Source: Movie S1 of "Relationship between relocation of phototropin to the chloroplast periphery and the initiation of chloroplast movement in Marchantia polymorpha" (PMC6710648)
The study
The authors examine chloroplast positioning and the blue-light receptor phototropin in gemmae of the liverwort Marchantia polymorpha, comparing cells of 0-day-old gemmae, just taken from the gemma cup, with cells of 1-day-old gemmalings cultured for 24 h.

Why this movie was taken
It is one of six time-lapse recordings, three per age. Part of a cell was irradiated with a blue-light microbeam on a temperature-regulated inverted light microscope, with red observation light and the sample held in hydrogel. The single grey panel is a transmitted-light view with no fluorescent marker. The white circle marks the irradiated area. From file order this is probably a 0-day-old gemma, but age and condition are not labelled. The three conditions were weak blue light (1 W/m2) at 22°C, strong blue light (10 W/m2) at 22°C, and weak blue light at 5°C. The white scale bar is probably 10 µm, as in the matching figure. Frame interval and duration are not given.

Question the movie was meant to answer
Do chloroplasts change position relative to the irradiated circle during the recording, and if so, how?

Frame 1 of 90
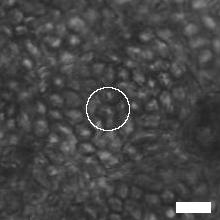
The subject is living tissue of a Marchantia gemma, either dormant and just out of its cup or already cultured for a day, since nothing in the frame shows its age. Its cells are packed with chloroplasts. These are the rounded bodies about 3–5 µm across if the bar is 10 µm, with contrast coming from their absorption and refraction of transmitted light. Chloroplasts in land plants can be repositioned: in Marchantia the single phototropin, a blue-light receptor kinase, directs them toward weak light, which improves light capture, and away from strong light, which limits photodamage. In Arabidopsis, short actin filaments at the chloroplast edge, dependent on CHUP1, drive this movement (PMC4853393). Cold can turn the weak-light response into avoidance, because photoactivated phototropin reverts more slowly and its signal builds up (PMC12812097).

The microbeam lights only part of a cell, so chloroplasts straddling or bordering the spot can reveal the direction of the response. Red observation light does not excite phototropin.

At the start, chloroplasts lie scattered and crowded around the roughly 12 µm spot, many separated by narrow dark gaps. Inside it a few small or indistinct bodies sit among darker cytoplasm or vacuole, with several clearer chloroplasts just outside its lower border. Cell walls are hard to trace, so which chloroplasts share the irradiated cell is uncertain. One frame cannot show whether any response has begun.

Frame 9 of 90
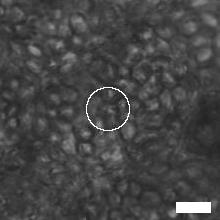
The chloroplasts around the blue spot have already begun to spread away from it, by a shift too small to catch from any one of them. Averaged over the zone 7–15 µm from the spot's centre and with tissue drift removed, they move outward by about 0.4 µm, and nearly nine in ten of the positions followed there go the same way. The tissue 20–30 µm away does not share this and moves slightly inward. A bias centred on the beam is what early avoidance would produce, probably through phototropin acting on the chloroplasts' actin. On top of it, individual chloroplasts turn or change apparent shape throughout the tissue, as undirected motility and small focus changes would cause.

At the spot, the chloroplast just outside its lower right edge becomes clearer and moves about 1 µm farther out, and the body inside the lower left edge holds its place. A small body just inside the right edge becomes more distinct while one just outside fades, which could be a change of depth. The lit area still holds as many distinct bodies as before, so the response is only starting and no chloroplast has visibly left.

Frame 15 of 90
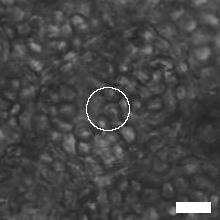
The chloroplasts near the beam continue their slow outward spread, on average another 0.3 µm in the zone 7–15 µm from its centre once drift is removed. The one just outside the lower right edge fits this: it ends up to about 1 µm farther from the spot although the surrounding tissue drifts upward, against its path. The zone immediately right of the spot loses some of its crisp outlines, the first sign of thinning there.

Inside the beam nothing has left yet. The body inside the lower left edge remains, and the one inside the right edge also holds its place. At the spot's centre, small indistinct bodies resolve gradually into a curved outline, which could be a chloroplast turning or coming into focus rather than arriving from outside.

Below the spot, clustered chloroplasts lose their separate outlines and a slanting streak develops beyond them. Chloroplasts may be sliding over one another as they are displaced, or the focal plane may be shifting, since outlines also change far from the beam.

The order, with chloroplasts outside the spot moving before those within it thin out, suggests that the avoidance signal reaches beyond the lit patch, though scattered blue light could act there directly.

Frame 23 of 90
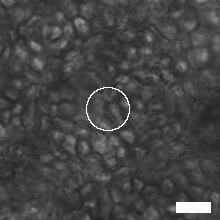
The chloroplasts just outside the beam keep moving away from it, now more slowly, by about 0.2 µm on average within 7–11 µm of its centre. The zones to the right and upper right of the spot lose contrast as distinct chloroplasts there become fewer or softer, while the tissue 22–30 µm away stays as sharp as before. Thinning that is confined to the beam's surroundings is hard to explain by a general loss of focus and fits progressing avoidance.

Inside the spot, the curved outline closes into a rounded body and then a slanted oval, shifting by no more than a micrometre or so. Because nothing is seen crossing the edge to supply it, this is probably a resident chloroplast turning or rising into focus, not accumulation. The lower left body spreads into a fainter band along the border but does not clearly leave.

The lower right chloroplast flattens and tilts; it now lies nearly 2 µm farther from the spot than at the start. Below the spot, the blurred cluster resolves again into separate chloroplasts, so its earlier loss of outlines was reversible overlap or defocus.

Chloroplasts far from the beam also sharpen, fade and reorient, so undirected motility continues beneath the directed shift.

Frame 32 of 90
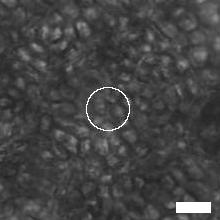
The lit area itself now begins to lose its distinct chloroplasts, as expected if avoidance has reached those inside the beam. Contrast within the spot and to its upper right drops by nearly a fifth, while tissue well away keeps its contrast, and the chloroplasts just outside spread by about another 0.25 µm.

The central chloroplast changes from a slanted oval to a rounder, softer body, as expected if a lens-shaped chloroplast turns toward face view, although defocus could contribute. It also moves a little over 1 µm toward the right edge. The whole tissue drifts by about 0.3 µm to the same side, which accounts for only part of this, so the rest is real movement within the cell.

The body inside the right edge, which had come to lie against the border, fades there without being followed across it. An indistinct one in the left half becomes clearer without a visible entry and may be changing depth.

Outside the beam, chloroplasts up and to the right also change outline, and the lower right chloroplast keeps roughly its distance. Undirected motility and small focus changes still contribute, but they do not explain a loss centred on the beam.

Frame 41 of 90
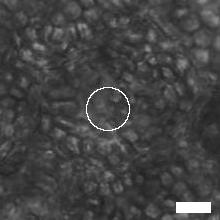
The chloroplasts inside the beam go on moving outward, and the lit area becomes visibly smoother. The central one continues toward the right edge by about 1 µm, three times the tissue drift, shrinking and fading as it nears the border. From the start it has travelled about 4 µm, of which drift explains less than half. A small one in the upper right half sharpens and shifts the same way. Neither is followed across the edge, so they may be leaving, sinking to another depth, or both.

This is how avoidance would look if phototropin were biasing actin on the chloroplasts' rims. The left-hand body dims without travelling outward, and nothing clearly enters, so there is no sign of accumulation. Just outside the beam the outward spread has slowed to about 0.1 µm, and the chloroplast at the lower right edge moves by only about 0.5 µm or less, perhaps because chloroplasts farther out leave little room.

Below the spot, separate chloroplasts merge again into a slanted band, while others farther below and to the upper right become distinct. Motility and small focus changes thus continue, but the loss of contrast is concentrated in and to the right of the beam.

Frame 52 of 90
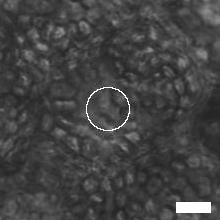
The central chloroplast, last seen against the right edge of the beam, is lost and leaves a dark patch, so the lit area now holds few recognisable chloroplasts. It disappears at the border after a steady outward path, which makes departure likely, though it was not followed across and may also have changed depth.

The small one in the upper right half moves only about another 1 µm toward the edge and blurs; tissue drift of roughly 0.5 µm explains about half of that. Chloroplasts just outside the beam still creep outward by about 0.2 µm on average, while those beyond 11 µm have stopped, as if the outer ones had reached the cell's edge or their neighbours.

A faint body becomes visible just outside the lower right border early on and then stays put, so it either rose into focus there or is a chloroplast displaced from the spot. The larger chloroplast beside it sharpens and becomes angular without approaching.

Far from the beam, some chloroplasts gain crisp rims while the cluster below loses its outlines, so a slight change of focal plane accompanies the movement. A few faint outlines return inside the spot, which shows that its clearing is not yet smooth.

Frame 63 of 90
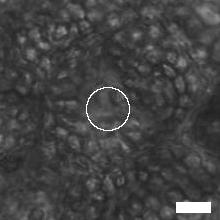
The chloroplasts around the beam have nearly stopped spreading, with no measurable outward shift in this interval, but the cleared area persists and nothing moves back in. Chloroplasts to the upper right continue to thin out near the beam: small bodies there fade where they lie and a rounder one appears slightly farther out. That could be retreat or a change of depth; the tissue well away from the beam keeps its sharpness, which favours a local change. A standstill with the spot still lit is what avoidance would reach once chloroplasts have moved as far as the cell allows.

Inside the beam, the dark gap left at the right edge fades early and a narrow horizontal bar slowly emerges in the lower half. Neither change involves a chloroplast seen crossing the border, so the bar may be a resident chloroplast turning edge-on or a structure at another depth.

Just outside the lower right border, the faint chloroplast sharpens into a tilted oval and shifts about 1 µm or less, while its neighbour flattens in place. These close neighbours stay outside the spot without moving farther, so avoidance on this side is incomplete or limited by space.

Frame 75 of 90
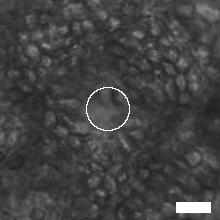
The lit part of the cell is now almost free of distinct chloroplasts and passes more light than before, while the tissue around it has become no brighter. Chloroplasts absorb the red observation light, so this fits fewer of them lying in the light path, the outcome of avoidance. The chloroplast-poor zone extends beyond the spot above and to its right, and clear chloroplasts line its outer side.

Inside the beam, the horizontal bar fades within the first several frames, leaving a smoother interior with darker patches toward its upper edges. The bar was probably a structure passing through the focal plane, with vacuole or thin cytoplasm now filling the view.

Just below and to the right, the tilted chloroplast blurs late without leaving, its flattened neighbour stays put, and the narrow slanted one keeps its place and angle, with no approach that would suggest accumulation. Farther below, a ring-like chloroplast shrinks from view and a slanting streak comes and goes, while chloroplasts to the upper right sharpen.

Most neighbours hold their positions now, so this looks like a plateau after earlier movement, with phototropin signalling probably maintaining the cleared state. The movie does not show the signal itself.

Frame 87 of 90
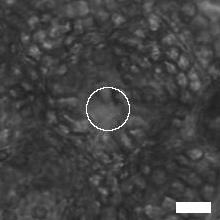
The chloroplasts hold the cleared arrangement, with none returning to the beam and no further measurable spread. The lit area stays smooth and passes slightly more light still, with the same darker patches toward its upper right, and no chloroplast is seen crossing its border. Avoidance has thus reached a plateau that lasts while the beam presumably stays on.

Just outside the lower right edge, the narrow slanted chloroplast broadens and softens, probably by rolling partly toward face view or leaving focus. Its tilted neighbour sharpens in place. Both shift by about 0.5 µm, as do chloroplasts far to the upper right, so this is mostly drift of the tissue.

Beyond them, a slanting streak emerges gradually where it lies. It is too long and thin for a typical chloroplast and is probably the lower wall of the irradiated cell coming into focus, in which case chloroplasts beyond it belong to a neighbour. Another pair of fine lines sharpens to the upper right, behind a row of clear chloroplasts, and may be the wall on that side. The chloroplasts there would then be lying against the cell's side wall, where land-plant chloroplasts typically go when they avoid light, while those below the beam had only a few micrometres to retreat into.

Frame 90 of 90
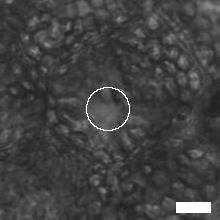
The chloroplasts end the movie cleared from the beam and from much of the cell above and to its right, which is an avoidance pattern. The lit area keeps its smooth interior and dark upper right patch, and no chloroplast crosses its border in these last frames. Just outside the lower right edge, the tilted chloroplast broadens slightly and the narrow slanted one dims, but neither approaches or retreats.

The slanting streak persists, and faint lines sharpen below and to the left of the beam. They are probably walls of the irradiated cell, in which case the chloroplasts between them and the beam share its cytoplasm and are held in the narrow space left on that side. Fine texture also changes in the chloroplast-poor area beyond those lines, consistent with a slight focus shift.

Over the whole recording, chloroplasts near the beam spread outward mainly in the first third, and the lit area then lost its distinct chloroplasts and passed about a fifth more light. Focus and tissue drift contribute but do not explain a change centred on the beam. Phototropin and the actin machinery downstream of it therefore probably work in this cell, although neither is labelled, and light dose, temperature and age are not shown.

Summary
Chloroplasts in this Marchantia gemma cell move away from the blue spot. Phototropin, which senses blue light, probably steers them; in Arabidopsis it biases the short actin filaments that move each chloroplast (PMC4853393). With tissue drift removed, chloroplasts 7–11 µm from the spot's centre move outward by about 1.3 µm on average during frames 1–31, on all sides, and by only about 0.5 µm more afterwards. Tissue 20–30 µm away moves slightly inward instead.

From about frame 23 the lit area loses its distinct chloroplasts. The central one travels about 4 µm to the right edge, less than half of it drift, and is lost there by frame 52. By frames 75–90 the spot and a zone above and to its right hold few sharp chloroplasts, the spot passes about a fifth more light, and distant tissue keeps its sharpness without brightening. Between frames 52 and 90 the spread has nearly stopped. Elapsed time is unknown because no frame interval is given.

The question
Yes: chloroplasts change position, and the change is avoidance. None gather in the circle at any stage. The outward shift is small for each chloroplast and hidden by about 4 µm of tissue drift over the movie, so it appears only when many are averaged. The companion recordings support the reading: chloroplasts gather at the spot in file s001, with its transmitted light falling, and leave it in s003, with its light rising as here, while the edge cells of s005–s007 show little directed movement.

Two limits remain. No chloroplast was followed across the border, and some may have changed depth. Those just below and right of the circle stay close to it, probably confined by a nearby wall. File order would make this the strong-light recording at 22°C, but avoidance would also fit weak light at 5°C. Movement is linked to phototropin collecting around chloroplasts, and 0-day gemma cells are described as static and dormant (PMC9802274), so a 1-day-old gemmaling is more likely than file order suggests. That is an inference.

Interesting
1. Chloroplasts 7–15 µm out move in frames 1–15, before those in the circle thin out, and the cleared zone in frames 75–90 extends beyond it. A signal spreading through the cell could drive this, or blue light scattered outside the circle. Confidence is moderate for the order and low for the cause. Smaller beams, chlorophyll z-stacks, a mock beam and a phototropin mutant would separate these.

2. Narrow profiles appear near the beam by frames 41–75, left of it and at its lower right, and the left one persists to frame 90. Some may be chloroplasts turned edge-on, cutting light absorption without travelling; others may be walls. Confidence is low to moderate. Three-dimensional chlorophyll imaging with actin inhibitors would test this.

3. Several bodies look two-lobed in frame 41, above left of and below the beam. They could be dividing chloroplasts, touching neighbours or internal starch. Confidence is very low. FtsZ labelling and longer three-dimensional tracking could distinguish them.

